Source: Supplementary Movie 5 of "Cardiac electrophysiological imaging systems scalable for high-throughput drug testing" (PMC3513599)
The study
The authors build low-cost optical systems to record membrane voltage and intracellular calcium in guinea pig hearts and ventricular slices, and try them with and without the calcium channel blocker nifedipine.

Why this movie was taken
It is part of the trial of a consumer high-speed camera (Casio EX-FH100) for calcium imaging. A whole, isolated, Langendorff-perfused heart (about 36 °C) is loaded with the calcium dye rhod-2, lit with green LED light and electrically paced at the apex at 5 Hz. Blebbistatin was used to suppress contraction. No nifedipine is mentioned for this recording. One panel: a processed map of normalized rhod-2 fluorescence, spatially median filtered, not a raw image. No colour bar is in the frames; the colours appear to run from dark red (low) to yellow and white (high calcium signal). Black is outside the mapped area; grey is the surround. The apex and pacing site are not labelled. Recorded at 240 frames per second; playback is slowed by an unstated factor and many frames are repeats. No clock or scale bar.

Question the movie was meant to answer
How does the calcium signal change over the heart surface, in space and time, during pacing?

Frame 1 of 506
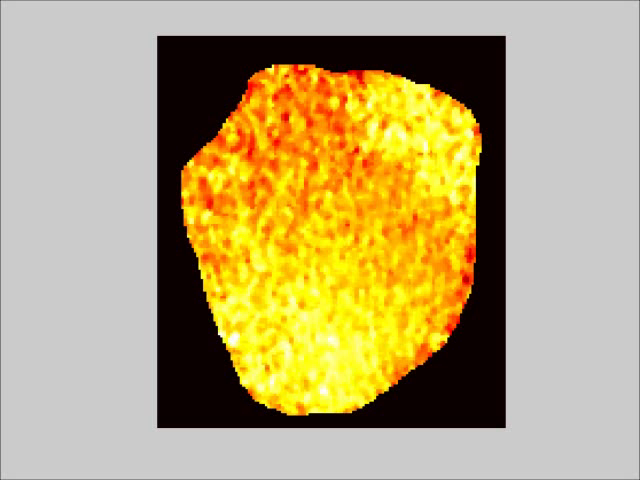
Most of the surface of this isolated guinea pig heart is a sheet of ventricular myocytes joined by gap junctions, so a stimulus at the apex should spread as an action potential from cell to cell. In each myocyte, depolarization opens L-type calcium channels, and the small calcium entry triggers a larger release from the sarcoplasmic reticulum through ryanodine receptors. SERCA and the sodium-calcium exchanger then clear the calcium before the next beat, due every 200 ms at 5 Hz. Rhod-2 fluoresces more when it binds calcium, and blebbistatin blocks myosin, largely uncoupling this cycle from movement. The recording asks where and when calcium rises and falls across the surface.

Here, much of the myocardium is partway through a calcium transient rather than at rest. Normalized rhod-2 signal is highest over the narrower end, probably the apex, and in a separate patch on one shoulder of the broad end; it is lower over the rest of that end and along one flank. This uneven pattern suggests that regions are at different phases of the beat, but a single frame cannot separate rising from falling calcium. The fine mottling is probably pixel noise amplified by normalization, not calcium release from individual cells.

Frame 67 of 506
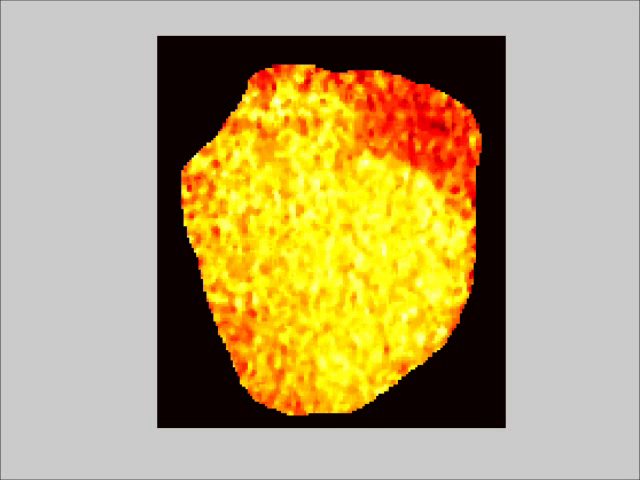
The ventricle completes the upstroke of its calcium transient and begins to recover, in an order that fits activation from the apex. The narrow end already had high rhod-2 signal; the mid-body and then the broad end brightened to join it, so those regions were rising, not falling, in the first frame. Sarcoplasmic reticulum release is probably synchronized by the spreading action potential. The rise is quick, with the whole ventricle past its peak about halfway through the interval, whereas the decline is slow. It is furthest along the lower flank and narrow end, as expected if SERCA and sodium-calcium exchange clear calcium earliest where it rose first.

The shoulder patch does the opposite: its calcium falls steadily to the lowest level on the surface while the neighbouring ventricle peaks. That sharp, persistent border suggests a separately timed tissue, probably an atrial appendage, insulated from the ventricle except through the conduction system. In this study's sinus-rhythm recording, a matching basal shoulder fires about 60 ms before the ventricle, as atrium should. Delayed ventricular activation or residual motion is less likely.

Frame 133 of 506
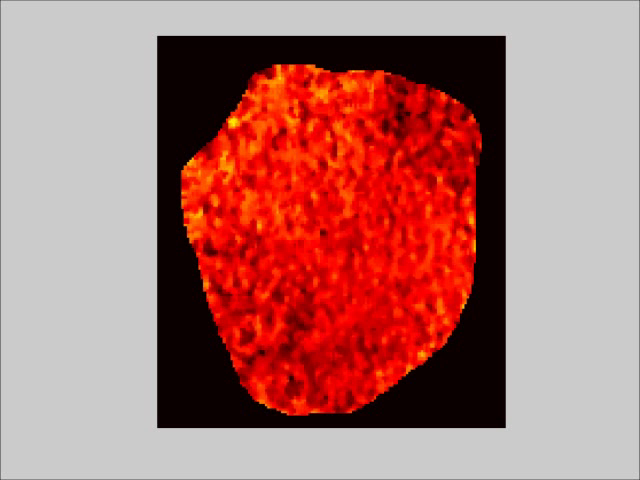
The ventricle is relaxing chemically: its myocytes are clearing the calcium released at the upstroke, and the surface approaches its diastolic level. Rhod-2 signal falls smoothly everywhere, more slowly than it rose, which fits pumping rather than channel release. In guinea pig myocytes SERCA returns most of this calcium to the sarcoplasmic reticulum, and sodium-calcium exchange exports much of the rest. The lower flank and narrow end fall first and become the lowest ventricular areas, while the broad end and its opposite shoulder stay highest. Recovery therefore roughly retraces activation from the apex, although earlier repolarization or faster uptake near the apex could contribute.

The suspected atrial patch keeps drifting down without an upstroke, and its border fades because the ventricle drops toward its level. That argues against a briefly delayed ventricular region, which should have risen by now. Whether its timing is locked to the ventricle, by retrograde conduction, or independent needs further beats.

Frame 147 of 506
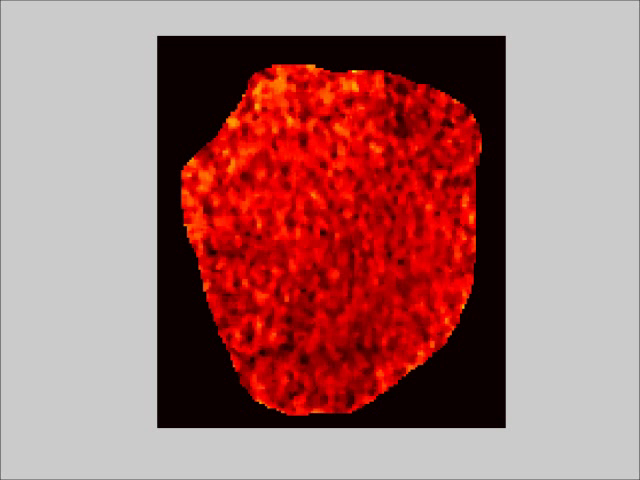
The ventricle is in late recovery, with myocytes still lowering cytosolic calcium and no new release anywhere. Rhod-2 signal falls most through the mid-body and along the flank below the suspected atrial patch, so the low-calcium area widens from the narrow end toward the base. The broad end's opposite shoulder remains highest, which supports the earlier view that recovery largely follows activation order. The narrow end, already low, drops less. This would fit calcium removal slowing as its level nears diastole, because SERCA and sodium-calcium exchange carry less calcium when less is available. The thin bright rim beside the narrow end is probably an edge or residual-motion effect, not retained calcium.

The suspected atrial patch barely changes, so its drift has largely levelled off, probably near its own diastolic level. Its border is now almost lost because the neighbouring ventricle has come down to meet it; its timing relative to the ventricle stays unresolved.

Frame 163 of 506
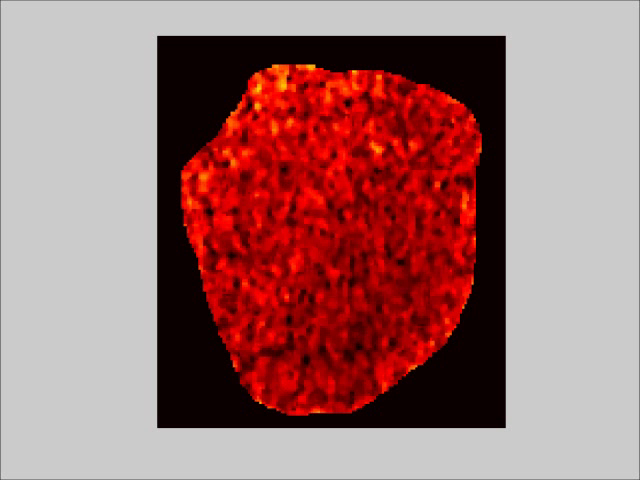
The ventricle is finishing its recovery: its myocytes are still clearing calcium, and the surface is becoming nearly uniform as the regions that rose last catch up. Rhod-2 signal slides down gradually through the mid-body and the broad end, while the narrow end hardly changes and is probably close to its diastolic level. Only the edge of the broad end and its opposite shoulder stay modestly higher, so the apex-to-base lag persists but is shrinking. Because the signal is normalized, this evenness means regions are at a similar phase of recovery, not that they hold equal calcium concentrations.

The suspected atrial patch stays roughly level while the ventricle falls past it, so it no longer stands out as the lowest area. Slight brightening along its inner border is too close to the pixel noise to call an upstroke. No region yet shows a new coordinated release, so the next paced beat has not visibly begun.

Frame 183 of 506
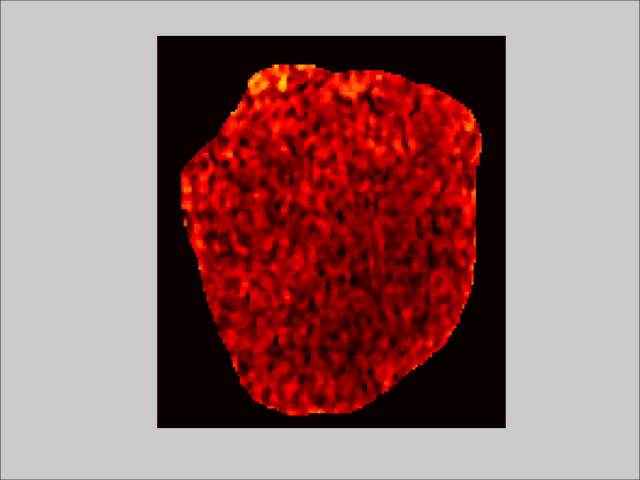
The ventricular myocytes are still in the slow tail of recovery, lowering cytosolic calcium with no new coordinated release. Rhod-2 signal falls a little further through the mid-body and on the shoulder opposite the suspected atrial patch, which loses most of its lead. The narrow end also dims slightly, so it had not quite reached its diastolic level before. The lowest signal now lies in the mid-body and toward the far lower flank, not along the flank and tip that declined first. This slow fall fits SERCA and sodium-calcium exchange working against a shrinking calcium load, but normalization prevents reading the darkest area as the one with least calcium.

The suspected atrial patch holds its level or rises marginally, and is now slightly above the neighbouring mid-body. Since the ventricle sank past it, this contrast alone does not show atrial release. A small spot at the margin of the broad end does brighten progressively, but it stays confined there. It could be local calcium release in basal or atrial tissue, though residual motion at the edge is at least as likely.

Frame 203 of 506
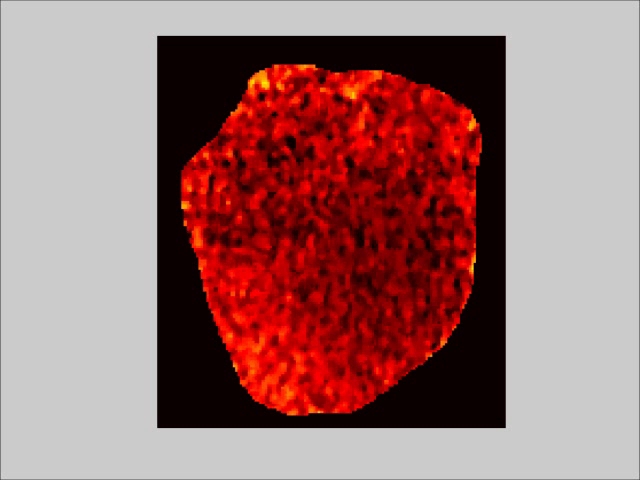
The next beat has begun: myocytes on one side of the narrow end are releasing calcium again while the rest of the ventricle is still recovering. Rhod-2 signal, flat there at first, rises along this flank and its tip, then strengthens and widens toward the mid-body. That onset supports the narrow end being the paced apex. A paced action potential is probably spreading through gap junctions, opening L-type channels and triggering ryanodine-receptor release in each newly excited region. The graded front could reflect conduction plus the time each transient takes to rise, so it is not a direct map of voltage.

The mid-body and much of the broad end stay low or dim slightly, and the far flank, the lowest area, has barely responded. In the previous beat that flank reached half-recovery about 15 ms after the narrow end, and it is late again now, so recovery has followed activation there. Its very low level is therefore not a sign of early recovery; uneven normalization probably contributes. The bright basal-margin spot has not spread, so it is not driving this beat.

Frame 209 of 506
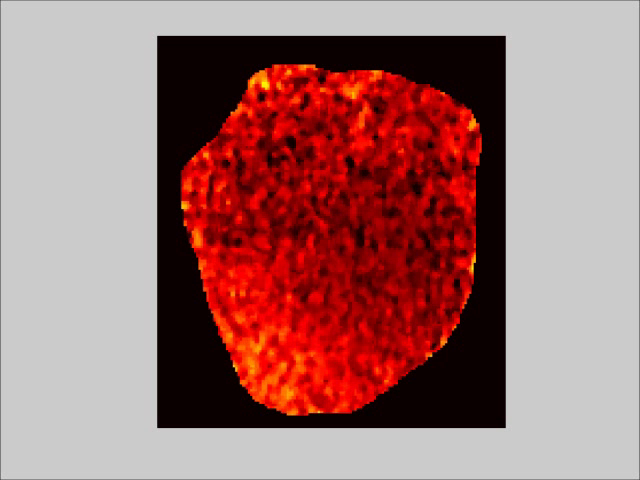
Calcium release is recruiting more ventricular myocytes outward from the narrow end, and the cells that started first are still filling their cytosol. Rhod-2 signal strengthens along the leading flank and tip, spreads across the tip toward the far lower flank, and reaches faintly into the lower mid-body. The upper mid-body and broad end, including both shoulders, show no coordinated rise. The ventricle is therefore in two states at once: release near the probable pacing site, and late recovery toward the base.

The change arrives as one step between repeated images, probably a single camera interval of about 4 ms. Such a rapid, graded advance fits action potential conduction through gap junctions, with each region triggering its own sarcoplasmic reticulum release; calcium diffusing between cells, or a cell-to-cell calcium wave, would be far too slow. The far lower flank lags but is beginning to respond near the tip, so it is probably later in the sequence rather than inexcitable.

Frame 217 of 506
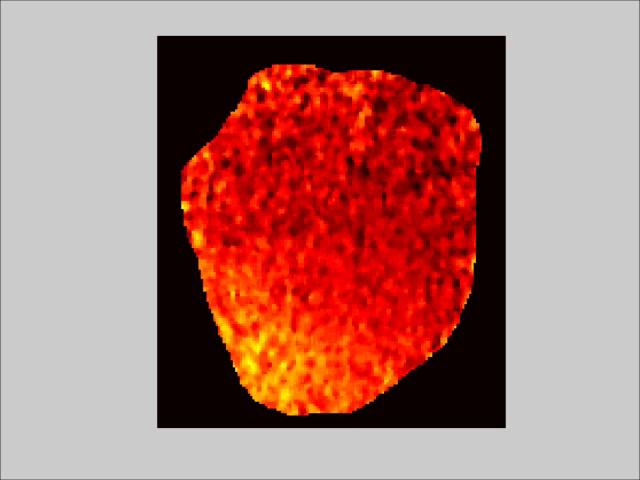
The paced beat now takes in the mid-body: more ventricular myocytes start releasing calcium while those at the leading flank and tip are still filling. Rhod-2 signal climbs furthest where release began, rises strongly through the lower and central mid-body, and fades to a weak lift over the broad end, including the shoulder opposite the suspected atrial patch. The far lower flank clearly joins in, which confirms that it is late rather than inexcitable. The suspected atrial patch itself does not change, and the basal-margin spot stays confined.

The early region's continued rise suggests that calcium accumulation outlasts the passage of excitation, so much of this gradient probably records time since local activation. Ryanodine-receptor release is probably still outpacing SERCA uptake and sodium-calcium exchange there. Light scatter and filtering also soften the front: in the unprocessed recording of the same heart, ventricular upstrokes are steeper. The advance comes in two steps, perhaps 8 ms if each is one camera interval, still consistent with electrical conduction.

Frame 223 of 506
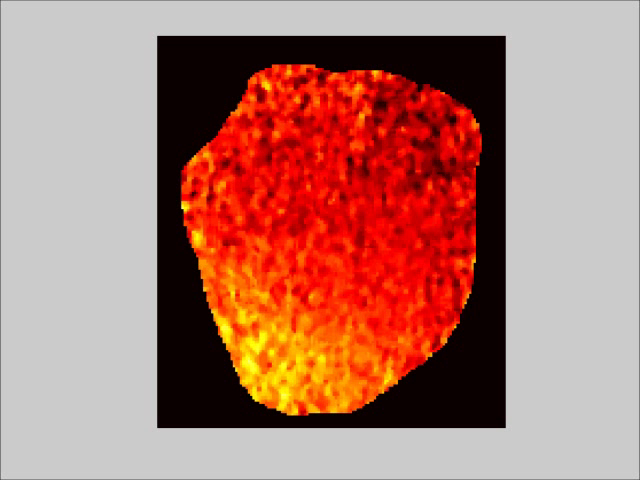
The paced beat is reaching the base: myocytes through the upper mid-body and part of the broad end are starting to release calcium, while those at the tip and leading flank are still filling. Rhod-2 signal rises in one step across most of the ventricle, staying highest at the narrow end and fading basally. The broad end responds faintly, mainly on the side of the leading flank; the late flank rises too but remains behind.

This broad, weak lift probably combines newly arriving action potentials with calcium accumulating in myocytes triggered slightly earlier, below the noise. Transmural or Purkinje activation from beneath could also help, but one surface view cannot show it.

The shoulder above the late flank, apparently the suspected atrial patch, does not join. Its edge is re-emerging as neighbouring ventricle brightens around it, supporting separate timing, although late ventricular activation is still possible until the base peaks.

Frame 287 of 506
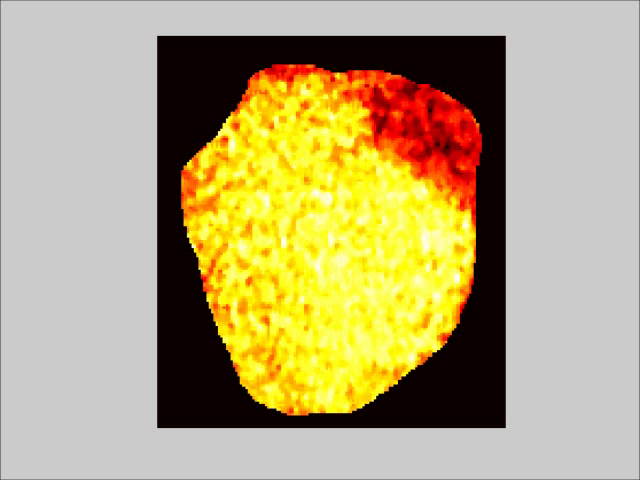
The ventricle completes its upstroke and turns toward recovery, as release in the last-recruited myocytes brings the base and late flank to their peak. Rhod-2 signal climbs steeply at first, filling the mid-body and then the broad end, and then levels off as SERCA and sodium-calcium exchange probably begin to match the slowing release. The leading flank and tip are already dimming slightly while the late flank, among the last to rise, is now among the brightest areas, so early-activated myocytes again recover first.

The suspected atrial patch stays low behind a sharp border right through the ventricular peak, making late ventricular activation very unlikely. In the first frame it was high at a similar stage of the ventricular upstroke; now it is low. Its calcium cycle is therefore not locked one-to-one to the paced ventricle, and motion repeating with each beat explains it poorly. If it is atrium, it probably follows its own sinus rhythm, although intermittent retrograde conduction is possible.

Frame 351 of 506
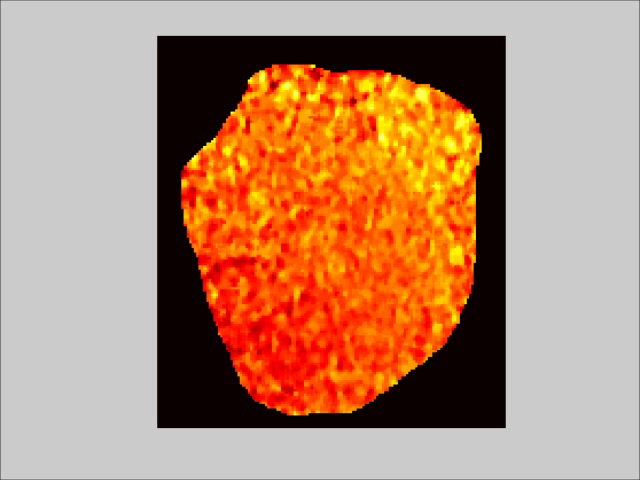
The suspected atrial patch fires its own calcium transient while the ventricle is recovering. Its myocytes stay low through the early ventricular decline, then rhod-2 signal rises quickly across the whole patch, making it the brightest area and inverting its border with the ventricle. This fast rise fits action-potential-triggered sarcoplasmic reticulum release; no front within the patch is resolved. At the same stage of the previous ventricular recovery the patch was falling, so beat-locked motion or normalization is an unlikely cause.

Ventricular calcium meanwhile falls gradually, earliest and furthest along the leading flank and tip, while the late flank stays higher. Recovery again broadly follows the order of activation, with SERCA and sodium-calcium exchange probably doing the clearing.

The patch has had one new upstroke since its initial high state, so it cycles more slowly than the ventricle. Independent sinus rhythm with AV dissociation is plausible. Retrograde conduction of every second paced beat at a fixed delay fits poorly: this upstroke comes about 100 ms after the ventricle's, whereas the patch was already at or past its peak while the first ventricular beat was still rising.

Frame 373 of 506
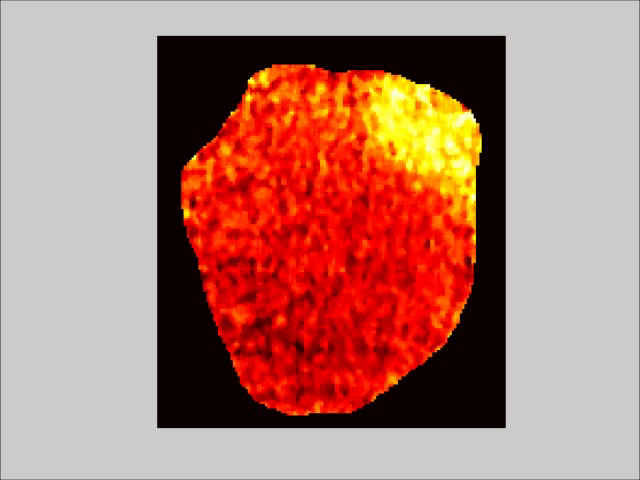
The suspected atrial patch completes its calcium upstroke while the ventricle beside it keeps clearing calcium. The patch was still rising in the last frame; rhod-2 signal then climbs through the first half of this interval and levels off near its peak, probably as SERCA uptake and calcium export come to balance the slowing release.

Bordering ventricular myocytes dim as the patch brightens, so its excitation is not crossing directly into them. That silence alone does not prove insulation, because they were activated only about 90 ms earlier and were probably still refractory: in other perfused guinea pig hearts the ventricular refractory period is about 130 ms at fast rates [PMC5322976]. The converse is stronger evidence for atrium separated by fibrous tissue, since the patch stayed low when the ventricle fired along its border. The impulse could still reach the ventricle later through the AV node; no ventricular response is visible yet. The slight extension along the upper late flank may be atrial edge or scattered light.

Ventricular calcium falls everywhere, staying lowest near the narrow end and somewhat higher at the broad end. The late flank keeps most of its modest excess, so the recovery lag across the ventricle has not yet clearly shrunk.

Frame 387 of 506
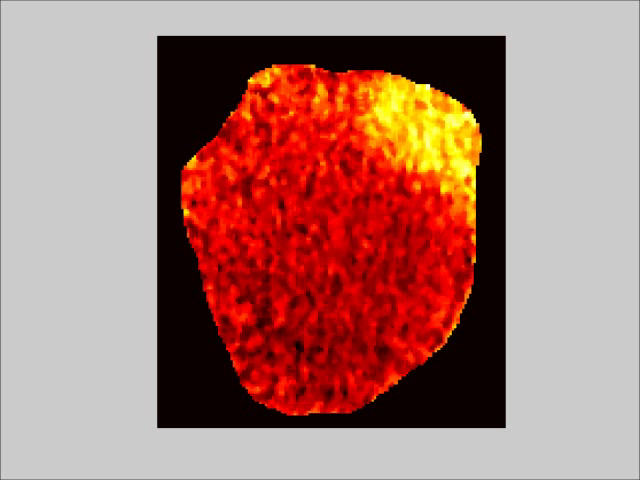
The ventricle moves into late recovery, its myocytes still clearing calcium, while the suspected atrial patch passes its peak. Rhod-2 signal falls in small steps across the mid-body, and the late flank nearly evens out with its surroundings. The narrow end, already low, changes less, and the broad end and the shoulder opposite the patch stay slightly higher. This repeats the convergence of the previous beat, as expected if SERCA and sodium-calcium exchange slow as calcium nears diastole.

The patch stays far above the ventricle but becomes slightly dimmer and patchier, so calcium removal there has probably begun to exceed release. The drop is close to the noise, and the patch's border does not advance.

No ventricular region rises in response to the patch's beat. The interval is short, roughly 12 ms if each step is one camera interval, and AV nodal delay lasts tens of milliseconds, so this does not yet exclude conduction to the ventricle.

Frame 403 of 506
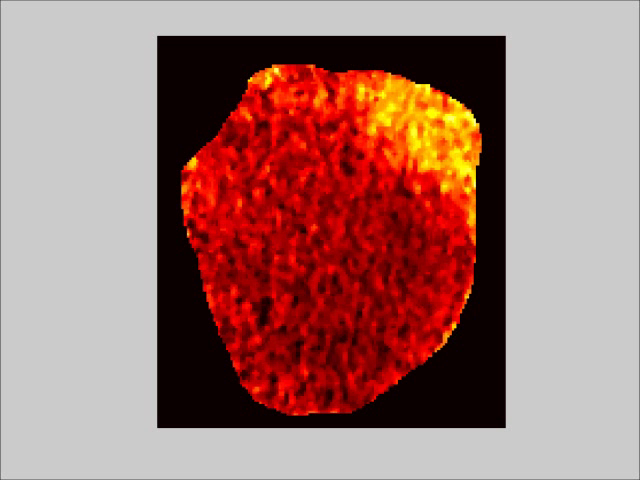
The suspected atrial patch is now clearly in its own recovery: its myocytes are lowering calcium, so the slight dimming in the last note was the start of a real decline. Rhod-2 signal weakens stepwise across most of the patch rather than from one edge, as expected if SERCA and sodium-calcium exchange are clearing a release that was nearly synchronous. It remains far above the ventricle.

The ventricle continues its slow late recovery. Calcium drops a little further through the mid-body, and the area beside the late flank, just below the patch, becomes one of the lowest. The same side was lowest late in the previous beat, although it activates late. This does not mean that it recovers faster, because it reached half-recovery about 15 ms after the narrow end, matching its late activation. It is among the brightest tissue in the unprocessed recording of this heart, where normalization leaves less noise and so a lower floor; that is the likelier cause.

No ventricular region answers the patch's beat. The longer silence makes conduction into the ventricle less likely, but AV delay could still account for it.

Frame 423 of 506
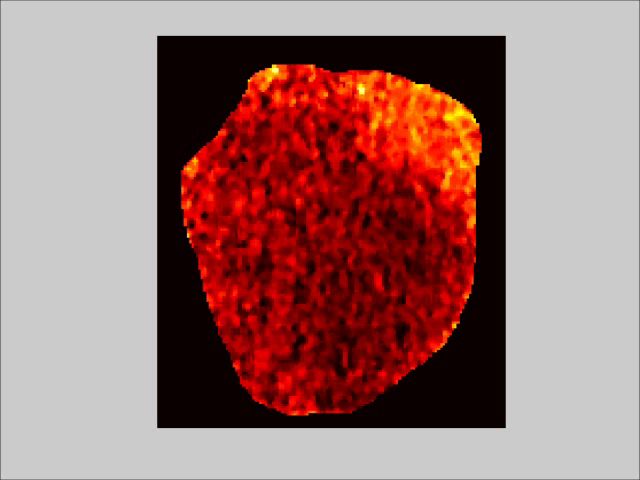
The suspected atrial patch is well into recovery, its myocytes removing calcium steadily while the ventricle nears the end of its own cycle. Rhod-2 signal drops substantially across the patch in a few small steps, furthest along the inner border with the ventricle; the outer margin stays brightest. The decline is therefore less uniform than I said last time. The inner zone may have activated or recovered earlier, or its signal may be blended with that of ventricle beneath or beside it. In other work, atrial myocytes often clear calcium faster than ventricular ones, with more SERCA and less phospholamban, but normalization makes that comparison uncertain here.

Ventricular calcium falls only slightly, mainly through the mid-body and beside the late flank. Slight brightening at the narrow end is within the noise, so the next paced release is not yet evident. The ventricle still shows no response to the patch's beat.

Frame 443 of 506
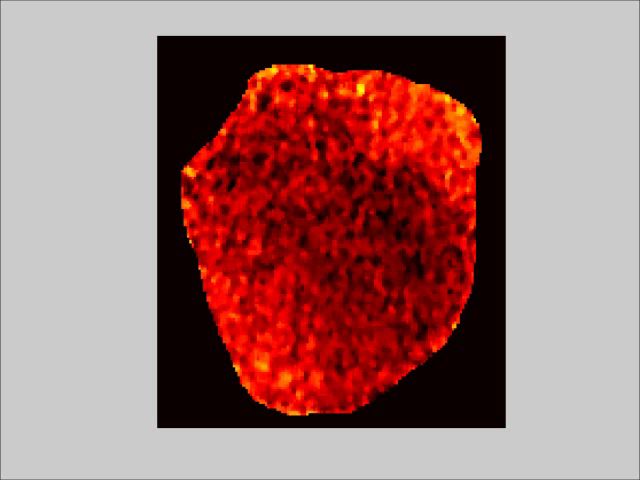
The next paced beat has started: myocytes along the leading flank and tip are releasing calcium again, while the upper mid-body and the shoulder opposite the suspected atrial patch are still lowering theirs. Rhod-2 signal lifts faintly at the tip, then strengthens in small steps and spreads into the lower mid-body; the late flank has barely responded. The faint brightening I dismissed in the last note may have been the first sign.

This is the same onset site and shape as the previous beat, about 240 movie frames earlier. If that is one 200 ms cycle, a camera interval lasts about five movie frames, which supports the earlier estimate of about 4 ms per step.

The suspected atrial patch keeps recovering and does not reset with this beat. Release begins far from its border and in the paced pattern, so the stimulus, rather than conduction from the patch, probably drives it. A conducted beat emerging near the apex is less likely but possible.

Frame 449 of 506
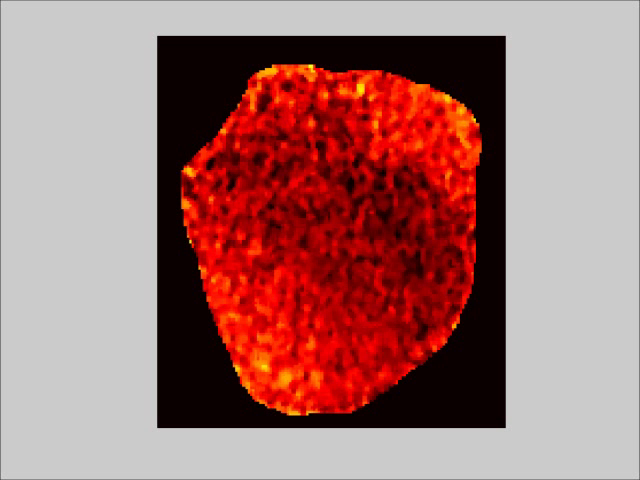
The paced beat gains ground: myocytes along the leading flank and tip are still accumulating calcium, and neighbours in the lower mid-body and across the tip are joining them. Rhod-2 signal rises in a single step, probably one camera interval of about 4 ms, strongest where release began and fading toward the late flank, which lifts only near the tip. The upper mid-body and base show no coordinated rise. Ryanodine-receptor release is probably outpacing SERCA uptake in the early region while the action potential recruits tissue ahead.

The pattern closely matches the previous beat at the same stage, although the suspected atrial patch fired in between, so that beat has not visibly altered ventricular activation. By the same timing, about 90 ms has passed since the middle of the patch's upstroke, longer than the roughly 60 ms from atrial to ventricular calcium upstroke in this study's sinus-rhythm recording, making conduction into the ventricle unlikely. The patch itself dims only marginally, continuing its recovery.

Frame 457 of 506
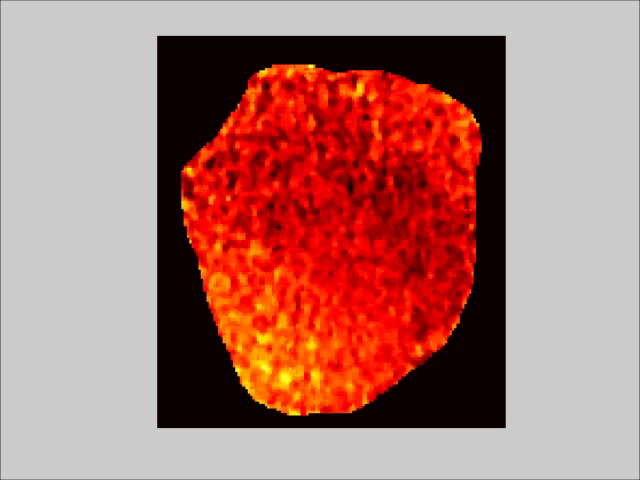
The paced beat now recruits most of the ventricle: myocytes in the mid-body are starting to release calcium, while those at the leading flank and tip are still filling. Rhod-2 signal rises in two steps, probably about 8 ms together. It becomes brightest where release began, then lifts the central mid-body, with a weaker rise toward the base. This nearly repeats the previous beat at the same stage, as expected if each stimulus sends the action potential along the same gap-junction route.

The ventricle beside the late flank brightens too but remains darkest. Part of that darkness is the low level it started from, which probably reflects normalization rather than deeper recovery. Its lateness is real, though: in the previous beat it reached half of its rise about 17 ms after the tip.

The suspected atrial patch dims slightly as nearby ventricle rises, blurring their border. Ventricle next to the patch is among the last to brighten, which further argues against direct spread from the patch driving this beat.

